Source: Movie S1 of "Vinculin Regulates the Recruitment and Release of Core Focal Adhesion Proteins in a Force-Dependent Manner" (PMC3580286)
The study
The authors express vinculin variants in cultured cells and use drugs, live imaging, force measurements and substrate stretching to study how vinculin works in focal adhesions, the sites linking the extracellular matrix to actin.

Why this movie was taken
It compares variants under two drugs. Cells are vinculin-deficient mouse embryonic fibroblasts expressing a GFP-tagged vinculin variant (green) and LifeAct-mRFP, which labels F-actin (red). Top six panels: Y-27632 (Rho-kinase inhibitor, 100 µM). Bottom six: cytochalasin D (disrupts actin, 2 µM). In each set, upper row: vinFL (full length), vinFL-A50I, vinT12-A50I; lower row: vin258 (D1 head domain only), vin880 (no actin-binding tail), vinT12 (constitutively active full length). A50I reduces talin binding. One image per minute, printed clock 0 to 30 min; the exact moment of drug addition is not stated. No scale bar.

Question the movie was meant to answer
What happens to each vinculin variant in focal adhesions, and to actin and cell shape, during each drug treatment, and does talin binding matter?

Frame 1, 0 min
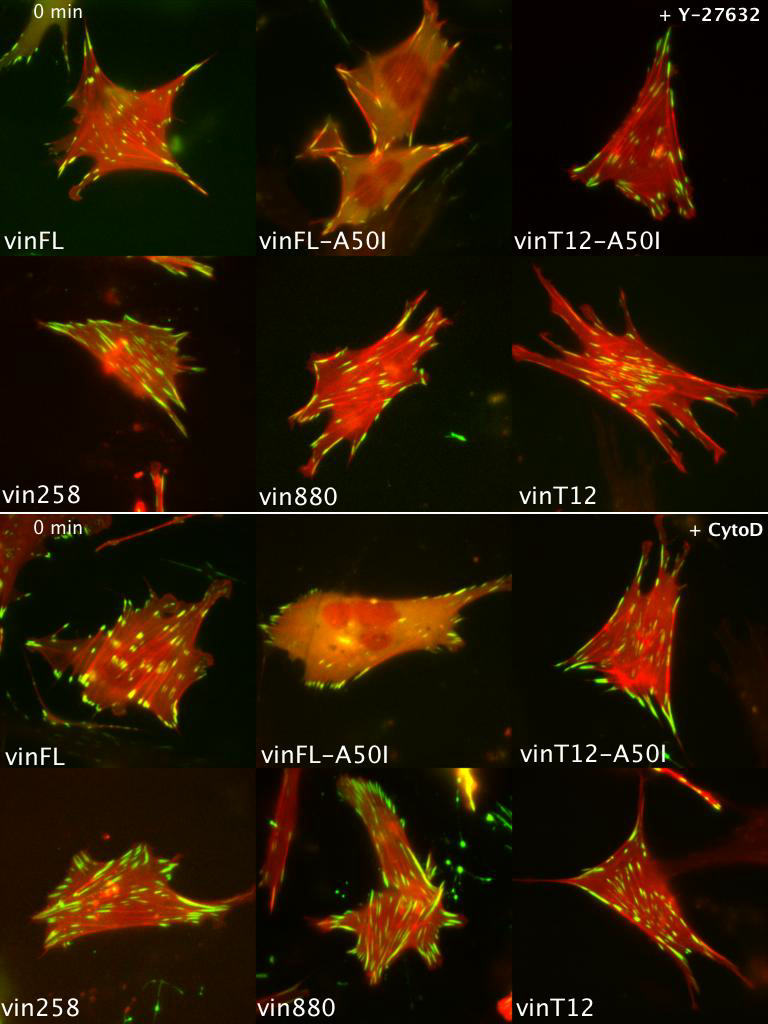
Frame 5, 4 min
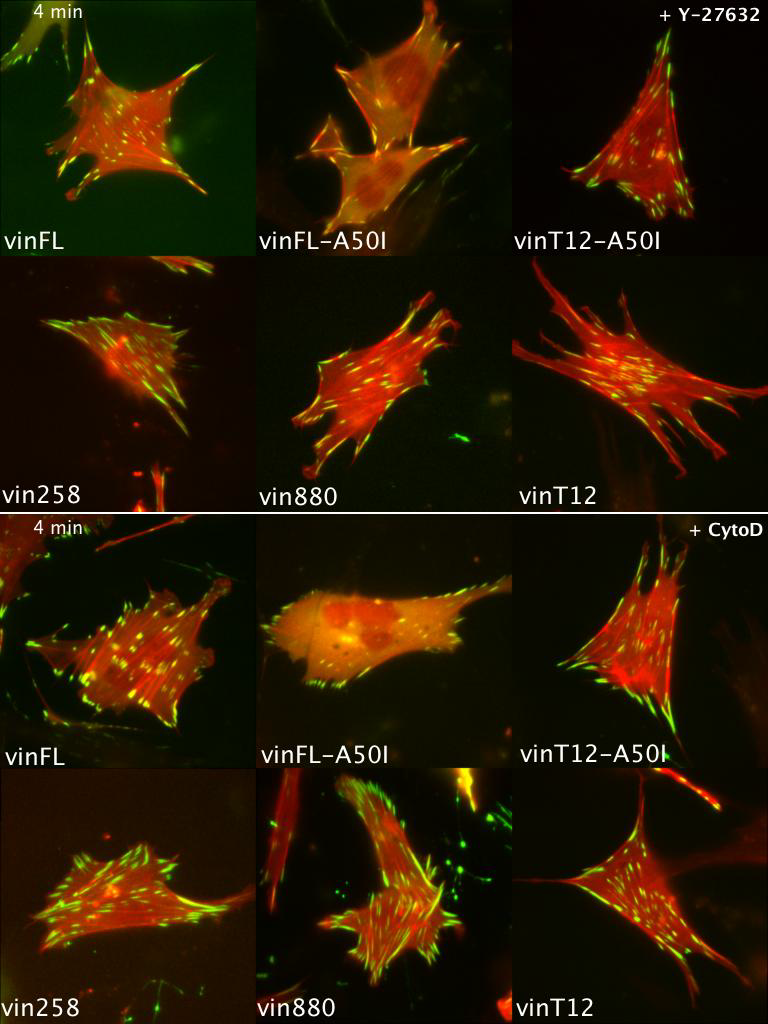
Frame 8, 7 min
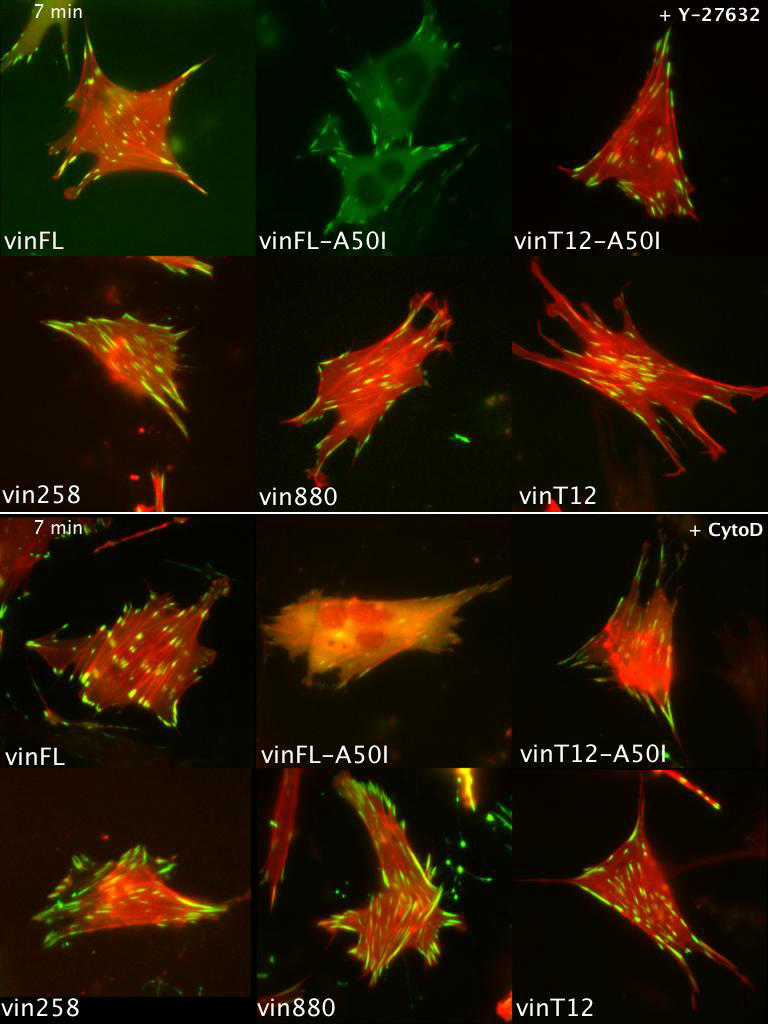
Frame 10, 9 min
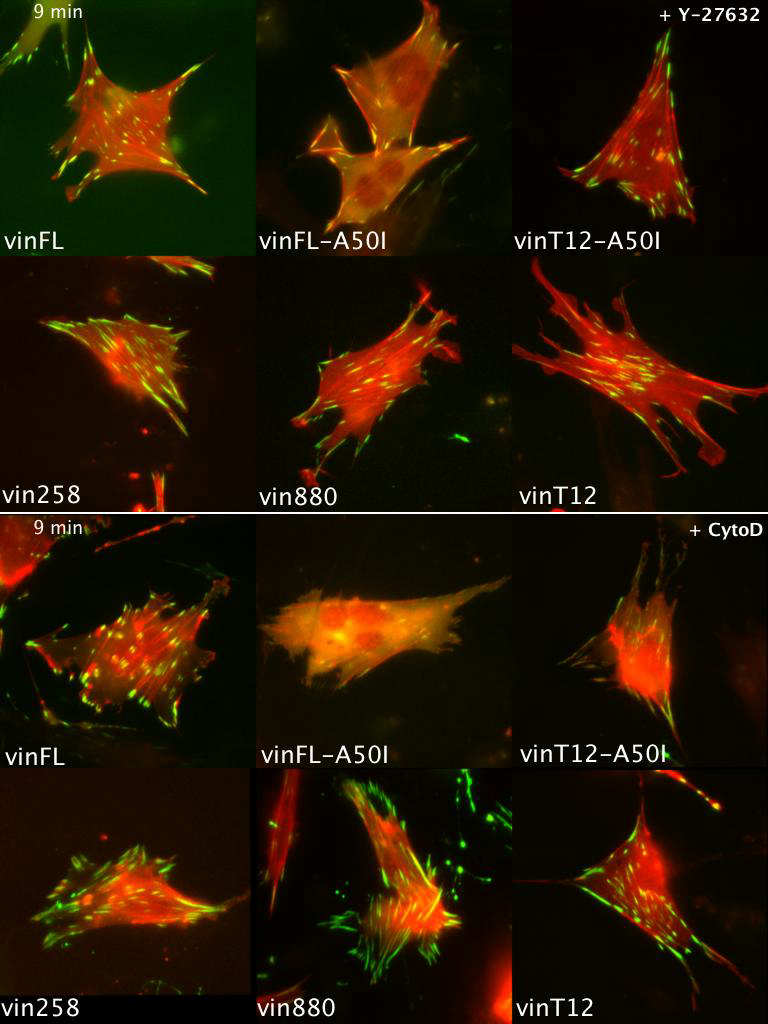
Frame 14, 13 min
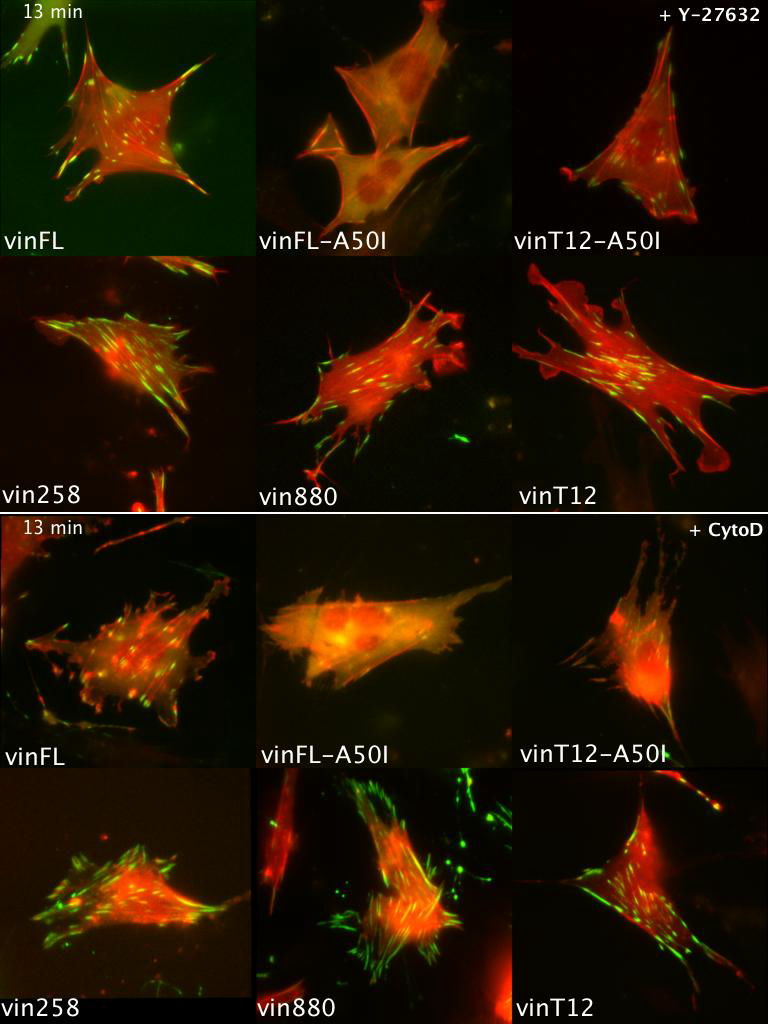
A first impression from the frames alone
A dim vinFL-A50I neighbour shows clear elongated adhesions, so the 'mostly cytosolic' look may depend partly on expression level. Seen: next to the two bright cells, whose GFP is mostly cytoplasmic, a very faint cell carries an array of elongated GFP streaks with little cytoplasmic haze. They are clearest in the GFP-only frame at 7 min. They weaken from about 11 to 16 min and are nearly gone in the GFP-only frame at 20 min. Established: adhesions have limited binding sites, so overexpressed protein spills into the cytoplasm. Inference: closed, talin-weakened vinculin may enter adhesions well when scarce, and the bright cells overstate its recruitment defect. The loss under the drug would then be the more robust effect of A50I. The notes did not use this cell.

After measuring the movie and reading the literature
Dim vinculin-mutant cell has adhesions; cause untested
One faint cell carrying the weak-talin-binding vinculin mutant shows real adhesions that fade under the drug just as in its bright neighbours, but one cropped cell cannot tell whether making less protein improves recruitment or whether it only looks cleaner because the visible part is thin.

Vinculin enters focal adhesions largely by binding talin. The A50I mutation weakens that bond, and full-length vinculin carrying it looks mostly cytoplasmic in two bright cells. The first reader saw crisp adhesions in a faint neighbour and suggested that overexpression creates the cytoplasmic look.

The observation holds for this one cell. In the GFP-only frame at 7 min, five streaks peak at 29-74 grey levels over a body of 22 and a background of 11 with SD 1.6. The cell has its own faint GFP and LifeAct body. Under Y-27632 all five fell to 23-35% of their starting excess, with half-loss at 11-14 min. In the bright cells 8 of 9 boxed adhesions fell to 15-43% and one to 62%, at nearly the same time. Release under the drug is thus shared by dim and bright cells in this field.

Whether expression level explains the difference cannot be decided. My first analysis suggested equal ratios of adhesion to haze, but its rings could reach outside the cell. Repeated strictly inside the cell, the dim cell's median ratio was 2.0 (3 streaks) and the bright cells' 0.82-0.86 (17 adhesions). One dim streak, at 6.3, exceeded every bright value; the other two did not. The difference was not significant (p 0.15, or 0.09 in frame 8), and all dim streaks belong to a single cell. Over the whole visible area the dim cell also has about twice the adhesion fraction (0.26-0.34 versus 0.12-0.20). These results lean towards the first reader.

Other results lean away. The dim cell's body leaves the panel. At matched haze the order reverses, although that match is biased towards thin parts of bright cells. In another movie a full-length vinculin cell has low haze at its edge and high haze at its centre. Yet my direct test, ratio against depth within bright cells, found no relation. I still judge thickness and cropping the likeliest cause, at about 45%, with expression at about 30%.

Brightness scaling is equally split: nearly proportional to mean GFP with hand-boxed adhesions, less than proportional with automatic ones.

The paper already shows clear vinFL-A50I adhesions before drug and plots their loss, normalised within each cell. Its conclusion concerns that release, not baseline recruitment. Figure S2, on overexpression, has no A50I. Later work shows that paxillin can recruit inactive vinculin, a possible route for a talin-weakened form.

Deciding needs many cells across expression levels, with a volume marker and a paxillin reference.

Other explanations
1. Expression level or saturation (the first reader), about 30%. For: visible-area adhesion fraction 0.26-0.34 versus 0.12-0.20; in-cell ratio median 2.0 (n 3) versus 0.82-0.86 (n 17), one of three dim streaks (6.3) above every bright value; automatic adhesion excess only about 2-2.6 times lower in the dim cell while mean GFP is 3.5-4.3 times lower, i.e. less than proportional. Against: not significant (p 0.15; frame 8 p 0.09) and nested in one dim cell; two of three dim ratios (0.96, 2.03) lie inside the bright range; hand-boxed adhesions gave about 3-fold versus 3.4-4.2-fold, near proportional.
2. The dim cell differs biologically (better spread, more tension), about 20%. For: long aligned streaks. No paxillin or traction channel, so untested.
3. Background, bleed-through or coding artefact, under 3%: streaks persist in GFP-only frame 8, far above noise.
4. Loss due to bleaching or focus, under 5%: step-like, and mean GFP of the bright cells stays at 39-52 in frame 21.

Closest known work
Nearest: PMC3580286 (opened; the source): same construct, cells and drug; A50I adhesions before drug and their loss are shown and plotted. Left as new: only an untested dependence on expression level.
PMC7039207 (opened, passages): A50I blocks vinculin-talin binding at mitochondria; paxillin can recruit inactive vinculin, a possible route for this mutant. No expression series in the passages read.
PMC4040925 (opened, passages): vinculin among 13 adhesion components exchanging between adhesions and cytosol at near-endogenous levels; no A50I in passages read.
PMC4856733 (opened, passages): review of vinculin recruitment; no A50I match.
PMC5807537, PMC10354202, PMC6895056 (opened by keyword): no A50I match. A guessed id, PMC2099183, could not be opened.

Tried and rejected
Rejected: bright-cell ratios up to 23, because the rings could include outside pixels; the in-cell rerun gave at most 2.5. Rejected as proof: whole-area fraction, which favours the first reader but includes the bright cells' nuclei and thick centres; haze-matched fraction, which favours thickness but selects thin parts of bright cells. The depth test found nothing, and since I have no case where it detects a known thickness effect, that null does not count as evidence of absence. Brightness scaling depends on selection: near-proportional by hand, less than proportional automatically. Positive control for the ratio: both vinFL-A50I panels rank lowest of 12 (0.99 and 1.06, others 1.98-8.53), though display scaling and few cells limit this.

